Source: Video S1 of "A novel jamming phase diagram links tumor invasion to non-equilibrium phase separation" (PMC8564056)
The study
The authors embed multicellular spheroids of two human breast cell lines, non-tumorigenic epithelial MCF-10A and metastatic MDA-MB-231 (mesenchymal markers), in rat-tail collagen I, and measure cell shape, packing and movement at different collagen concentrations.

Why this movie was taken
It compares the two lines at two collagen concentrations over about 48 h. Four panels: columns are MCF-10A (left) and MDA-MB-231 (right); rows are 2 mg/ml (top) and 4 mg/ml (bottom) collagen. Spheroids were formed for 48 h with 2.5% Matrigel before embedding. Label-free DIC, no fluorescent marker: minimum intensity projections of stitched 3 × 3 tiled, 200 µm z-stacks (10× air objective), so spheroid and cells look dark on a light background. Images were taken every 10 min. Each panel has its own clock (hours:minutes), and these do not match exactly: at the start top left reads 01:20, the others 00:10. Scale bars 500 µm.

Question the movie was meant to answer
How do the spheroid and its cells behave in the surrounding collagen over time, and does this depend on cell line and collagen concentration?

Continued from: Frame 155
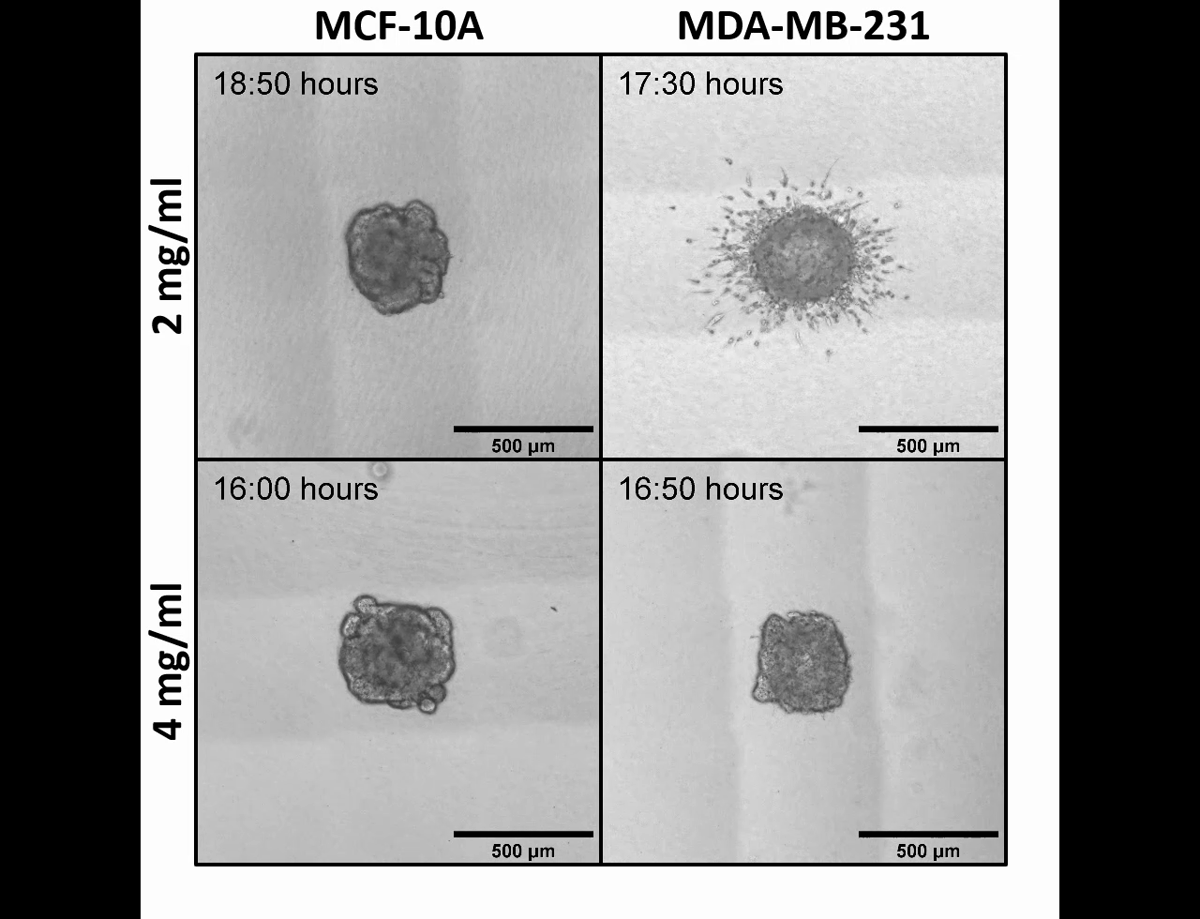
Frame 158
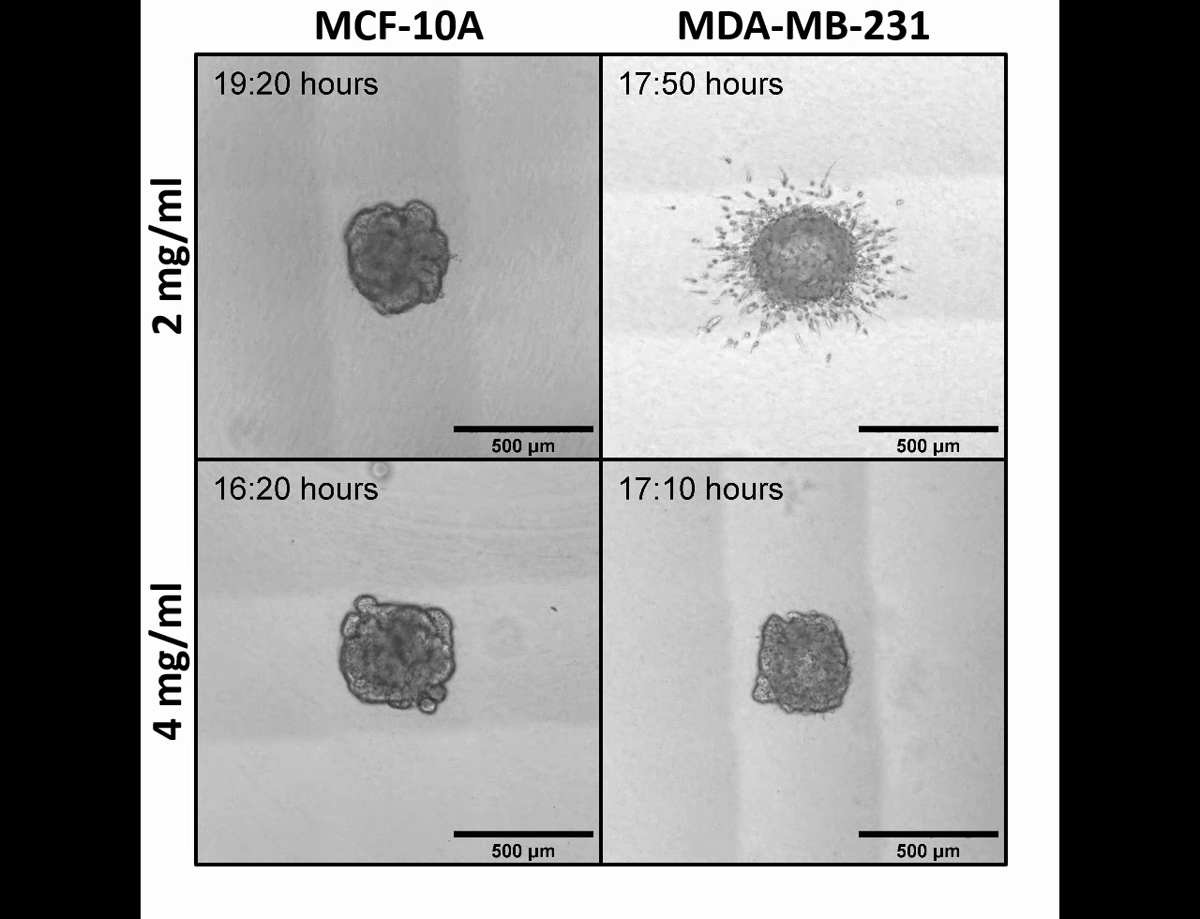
The MDA-MB-231 cells in 2 mg/ml collagen remain in steady single-cell invasion, with no clear widening of the invaded zone in 20 min. Their progress differs from cell to cell: one of the farthest cells moves perhaps 10–20 µm outward, while the outermost leader hardly shifts and a rounded cell near the front stays in place. This supports intermittent migration, in which each cell probably alternates between gripping and pulling through a pore and pausing to probe or brace against a tight one. A rounded cell could also be dividing or dying, which label-free contrast cannot decide.

In 4 mg/ml the same line stays packed. Its longest rim process becomes less distinct and may be retracting, again without drawing out a cell body.

Both MCF-10A spheroids keep their outlines. The fine process in 2 mg/ml looks slightly longer, perhaps by 10 µm, but no cell follows it, so cell–cell cohesion probably still outweighs its pull on the matrix.

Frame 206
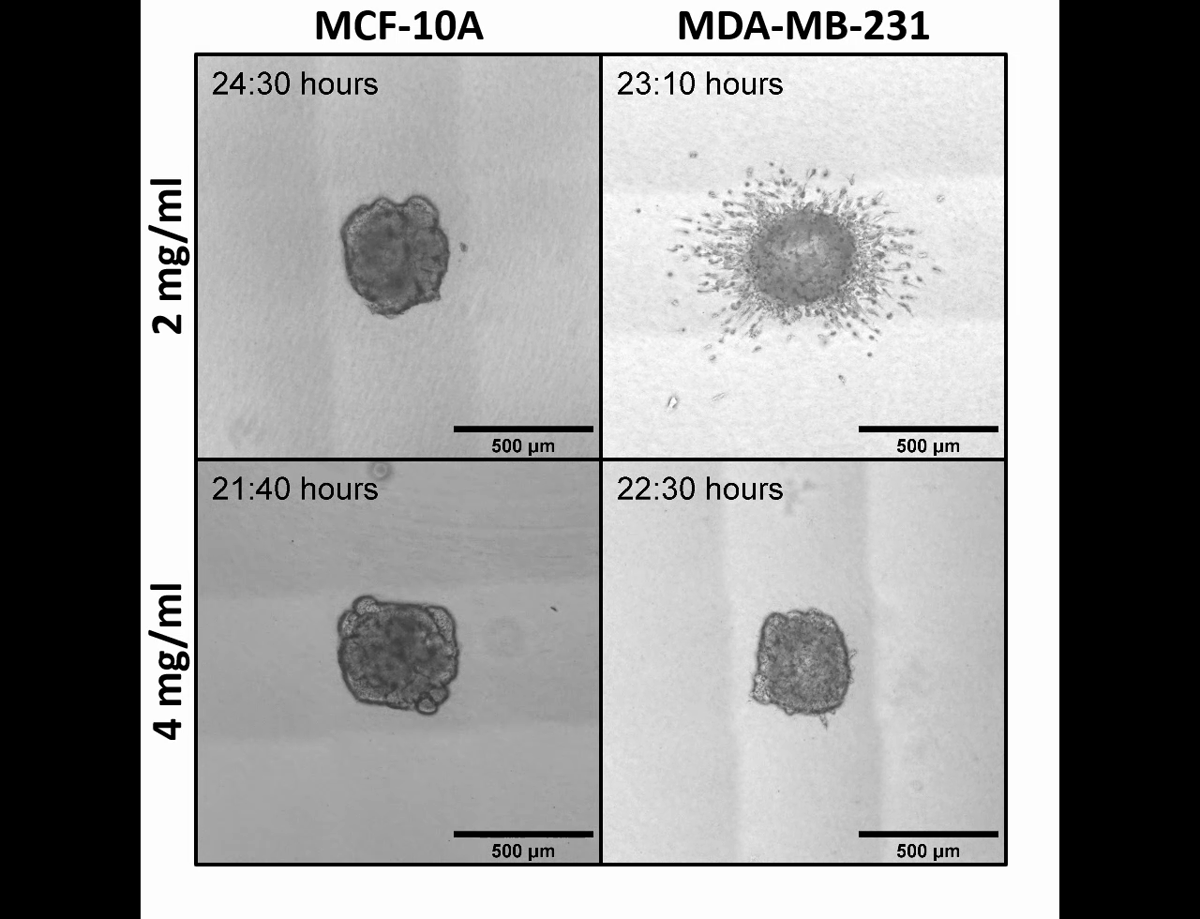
The MCF-10A spheroid in 2 mg/ml collagen now appears to release a single cell. Its process lengthens, thickens and forks at its far end while still attached at 23:10, and 10 min later only a compact body remains, later lying roughly 50 µm from the rim. Probing can therefore lead to apparent escape, despite cohesion. Such an abrupt change would suit a rear attachment that gives way under traction, while the rest of the mass stays cohesive and broadens by some 15–20 µm.

The MDA-MB-231 cells in 2 mg/ml keep invading singly, widening most of the zone to about 200–250 µm. One leader runs far ahead, covering about 300 µm in 5 h 20 min, near 55 µm/h, perhaps along aligned fibres or an easier path. Its bright-centred outline shows that it lies at a different depth from most cells, so it may be following another part of the gel. The core still does not shrink visibly.

In 4 mg/ml the same line extends clearer processes, some 30–50 µm long, but no cell detaches by 22:30. Its spheroid and the 4 mg/ml MCF-10A one each broaden by perhaps 10–15 µm and stay packed, consistent with slow growth or spreading.

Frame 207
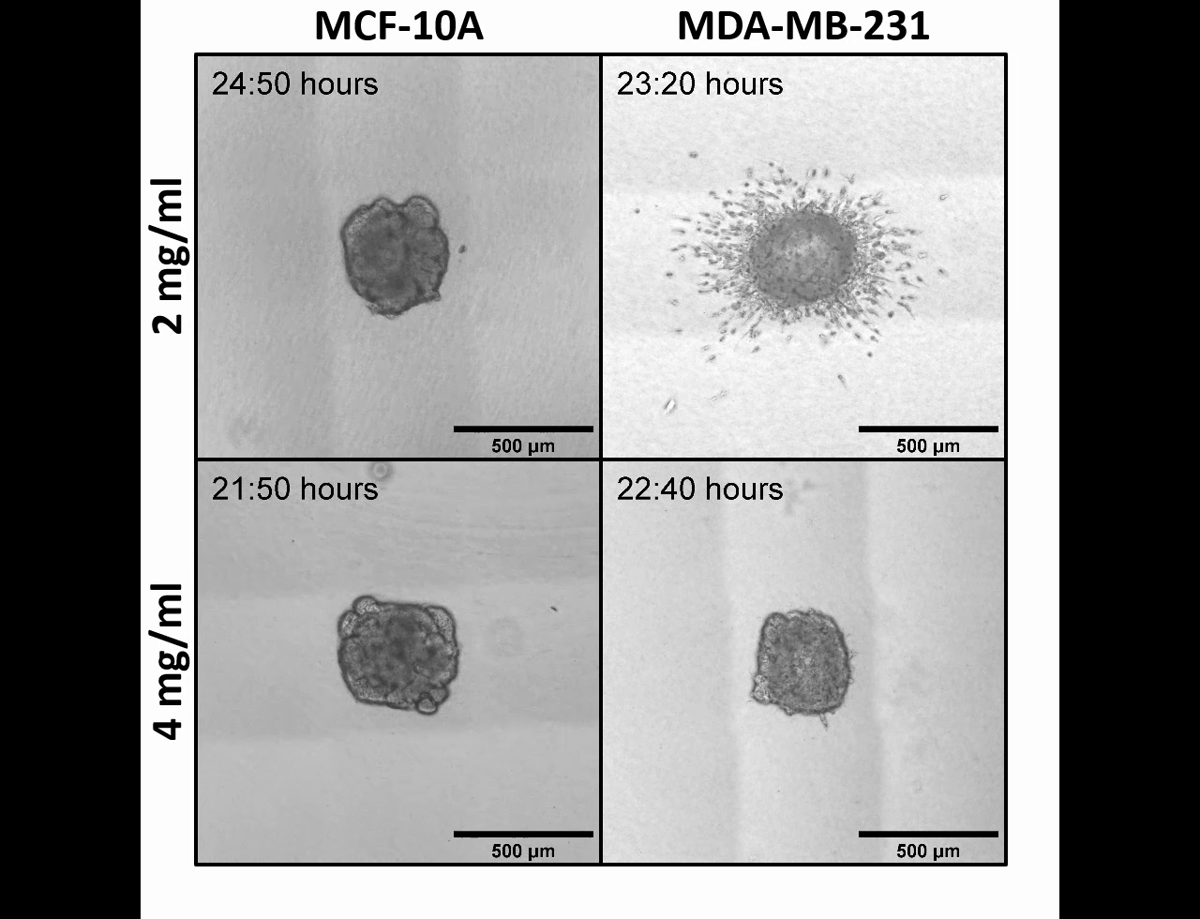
The MDA-MB-231 cells in 2 mg/ml collagen move at very unequal speeds, even over 10 min. The far leader and two outlying cells on another side of the spheroid each shift roughly 10–15 µm outward, while other cells near the front stay almost in place and the dense invaded zone does not widen. If real, these steps match or exceed the leader's earlier average of about 55 µm/h. Fast cells probably have softer or better aligned fibres to pull along, whereas slower ones may be pausing at tight pores, though one short interval cannot separate a burst from a lasting difference in speed.

The single MCF-10A cell in 2 mg/ml stays about 50 µm from the rim over 20 min and looks more compact, without a visible link to the mass. Detachment has therefore not led to immediate onward migration; it may be pausing between protrusions.

Both 4 mg/ml spheroids are essentially unchanged. The MDA-MB-231 processes persist without a cell following, so denser collagen still holds this line back.

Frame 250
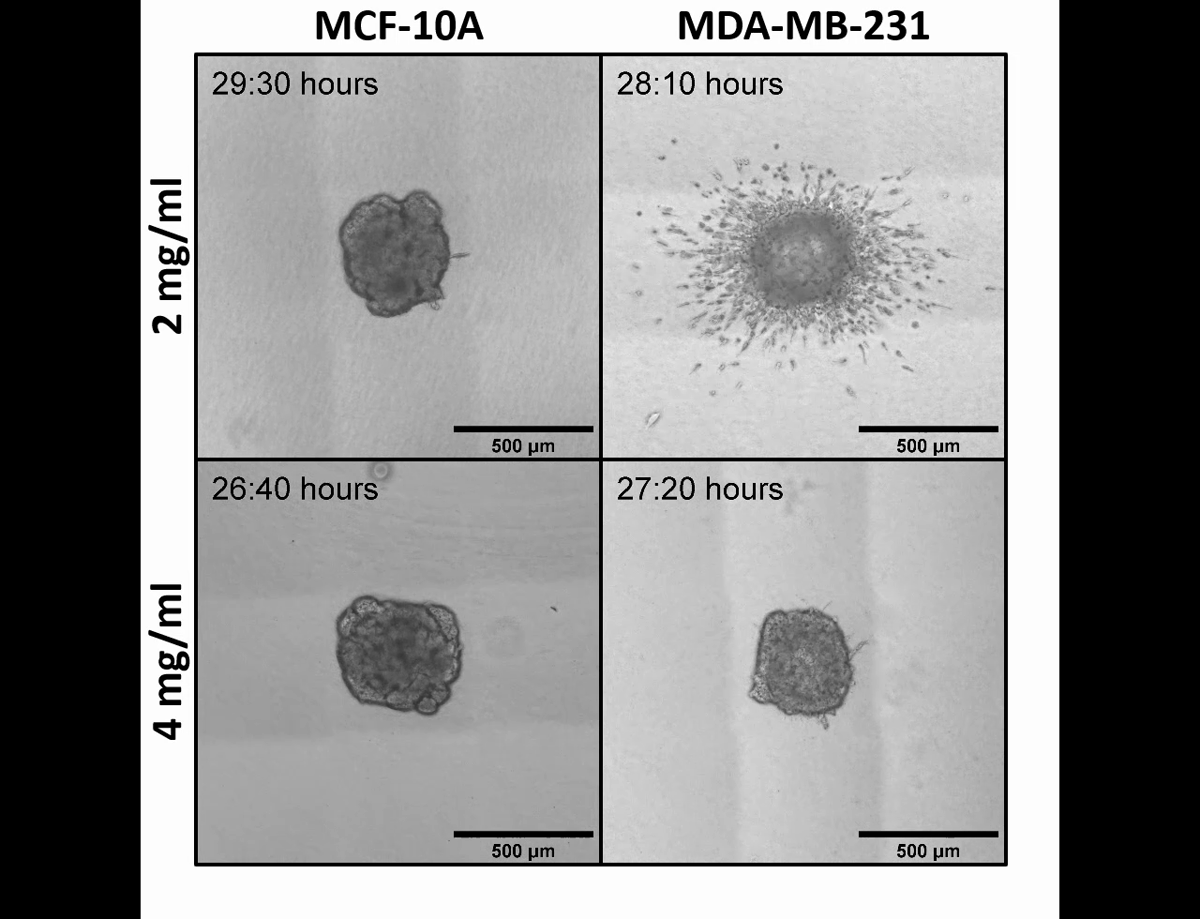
The MDA-MB-231 cells in 2 mg/ml collagen keep spreading singly, with most of the zone now reaching about 250–300 µm from the rim. New bodies fill the space close to the core, so escape probably continues behind the front. What appears to be the same far leader advances only some 75 µm in 4 h 50 min, near 16 µm/h, and half of that falls in the first 40 min before it nearly stops for over 2 h. Its earlier speed was therefore a burst, perhaps along an easier path, rather than a fixed trait.

In 4 mg/ml the same line extends a slanted process about 70–80 µm into the gel. It persists for roughly 4 h, and finer ones join it, but no cell separates: grip improves before passage does.

I must revise the MCF-10A escape in 2 mg/ml: the isolated body draws back toward the rim, stretches out again at both ends and by about 27:20 a thin process links them. It may have re-elongated and reattached, or always kept an unresolved tether. A second short protrusion appears nearby, and the spheroid broadens by about 15 µm. The 4 mg/ml MCF-10A spheroid widens by perhaps 10–15 µm; both stay cohesive.

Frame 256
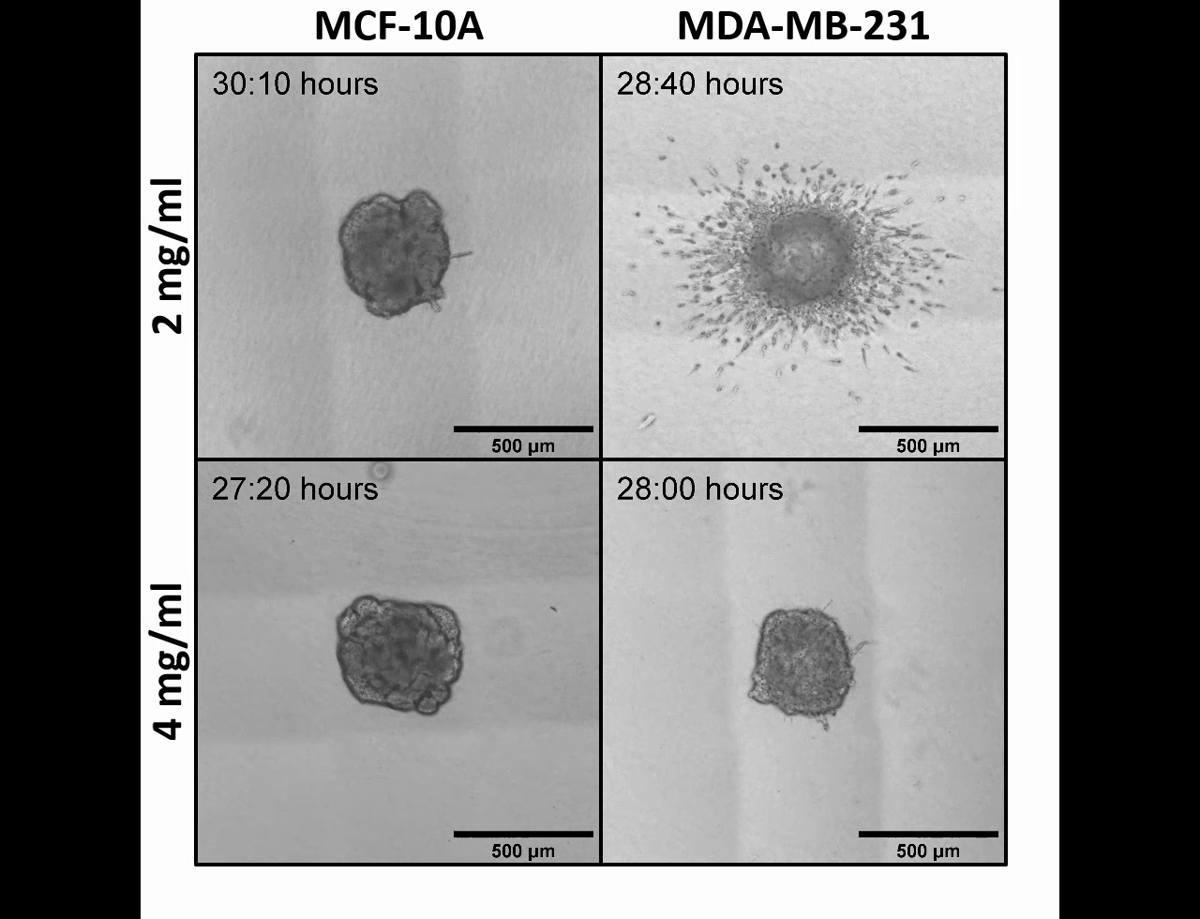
The MDA-MB-231 cells in 2 mg/ml collagen keep invading singly, and over these 30 min cell shape and speed seem to go together. The far leader moves roughly 20 µm outward, near 40 µm/h and well above its previous average of about 16 µm/h, while a stretched cell at the front gains perhaps 30 µm. Several rounded outlying cells hardly shift. Elongated cells are probably polarised and pulling on fibres, whereas rounded ones have weak or no directed traction; they might be pausing, dividing or dying. The leader's renewed advance supports stop-and-go migration, while the dense zone barely widens.

In 4 mg/ml the same line remains packed. Its longest process grows a thin tip that bends sharply and takes its total length past 100 µm, suggesting active probing, perhaps along a fibre, but no cell body follows.

The MCF-10A process in 2 mg/ml stays joined to the mass and looks straighter, perhaps 10 µm longer. That supports a tethered cell rather than an escaped one. The 4 mg/ml MCF-10A spheroid is essentially unchanged.

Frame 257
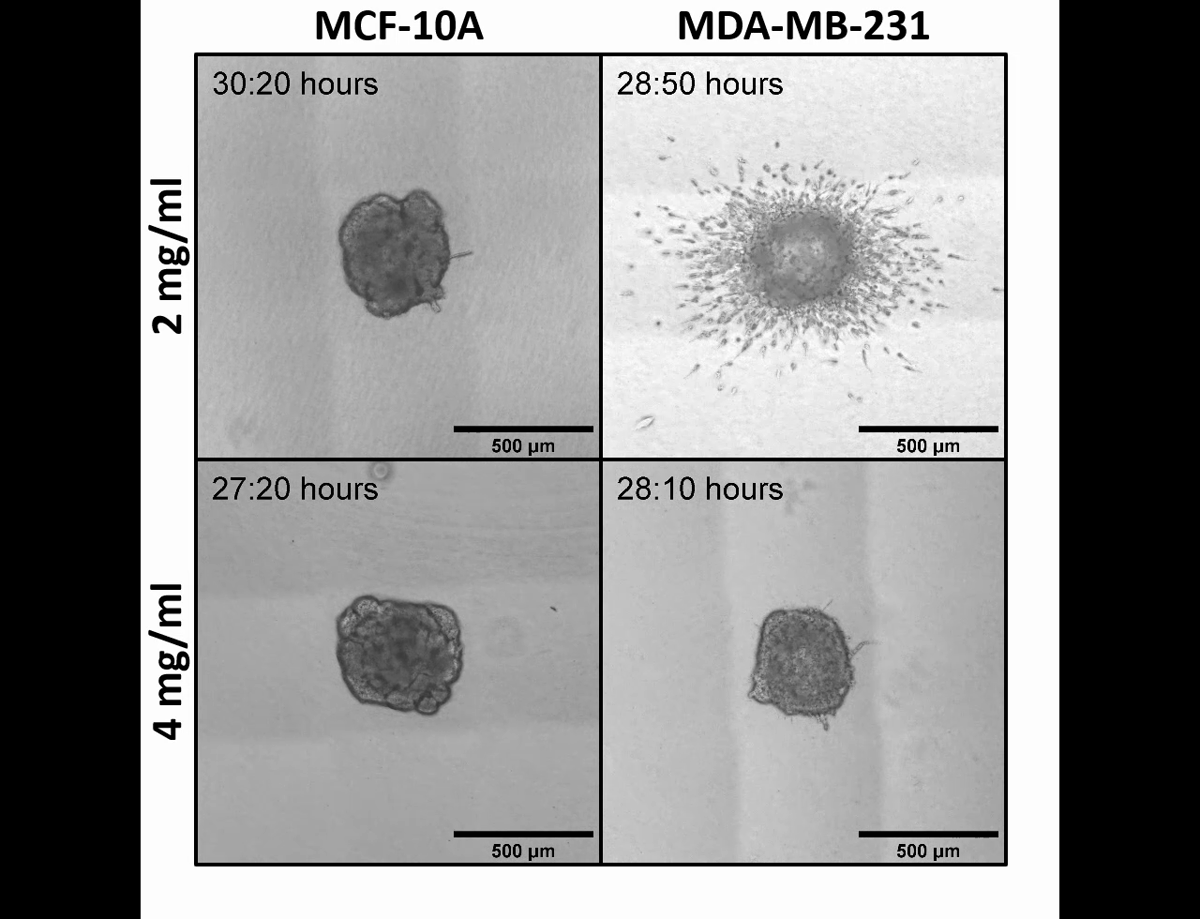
The MDA-MB-231 cells in 2 mg/ml collagen stay in single-cell invasion, but in these 10 min most cells change position by no more than a few micrometres. The far leader, which had covered about 20 µm in the previous 30 min, is now almost still, while the stretched cell at the front perhaps reaches 10 µm farther. That fits each cell's stop-and-go cycle of gripping and pulling, though the shift is near the limit of what one frame can show. The rounded outliers again hold their places. The paler core does not show that cells are leaving it, because the whole panel has brightened.

In 4 mg/ml the same line keeps its long bent process and finer rim processes without a cell body following, so anchorage outlasts any passage into the gel. The MCF-10A cell in 2 mg/ml remains tethered, with its process about the same length. The 4 mg/ml MCF-10A clock still reads 27:20, so its unchanged outline adds no evidence of stability.

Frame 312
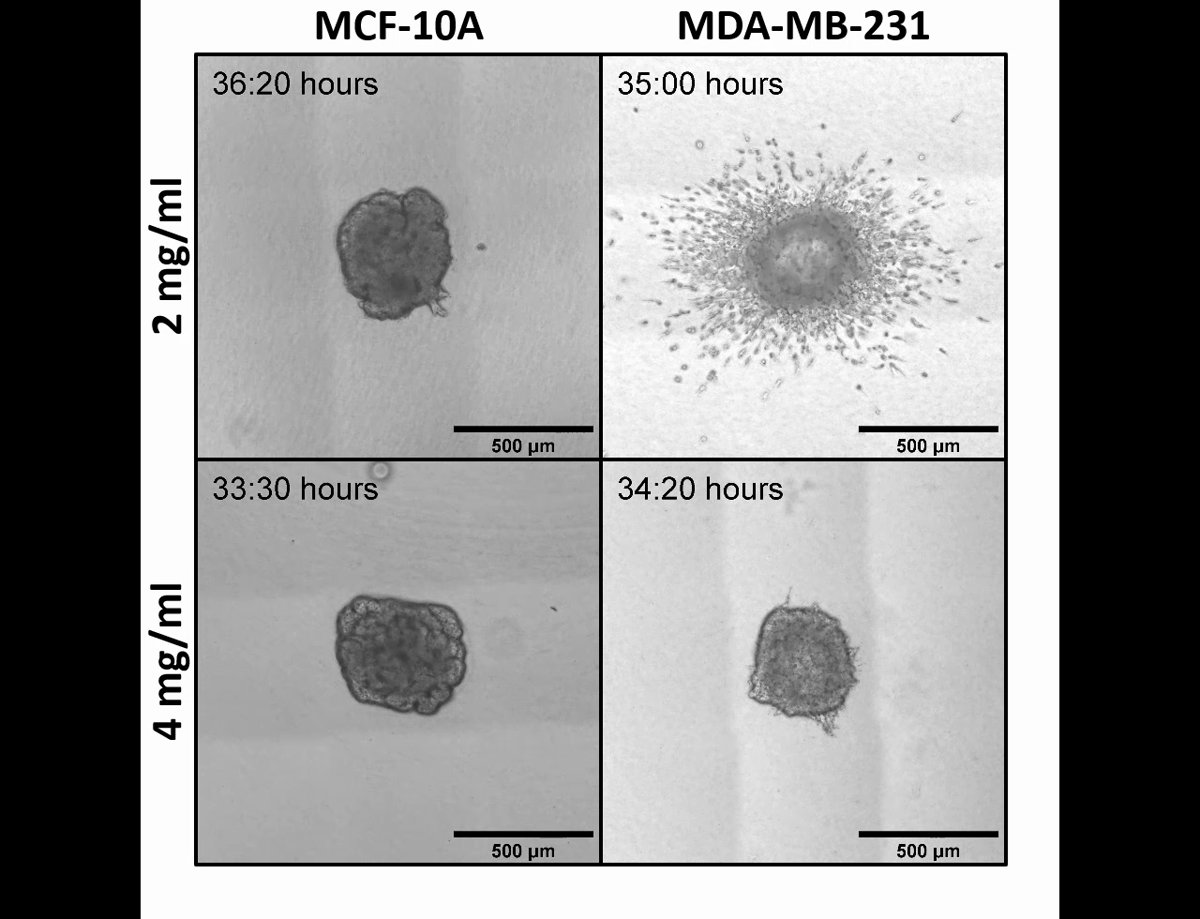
The MCF-10A spheroid in 2 mg/ml collagen appears to lose a cell again, and farther out than before. Its process stays joined to the mass and grows from about 85 to 125 µm by 35:40, then thins in the middle and breaks by 36:00. The front part gathers into a compact body about 100 µm from the rim, while a short stub remains at the rim and withdraws. The cell's pull on fibres has probably outlasted its rear attachment, though the previous apparent escape reversed and a thin tether may be unresolved. The other protrusion stays attached, and the spheroid broadens by about 20 µm.

The MDA-MB-231 cells in 2 mg/ml collagen keep dispersing singly to about 300–350 µm from the rim. The far leader moves out of view by 35:00, and many cells near the front are now rounded, perhaps pausing or dividing.

In 4 mg/ml the same line retracts its longest process by 30:10. Others extend elsewhere, one lasting only about 2–3 h, so the cells keep sampling the gel without escaping.

The 4 mg/ml MCF-10A spheroid widens slightly while its marginal lobes flatten into a smoother border, consistent with junction-coupled cells rearranging together.

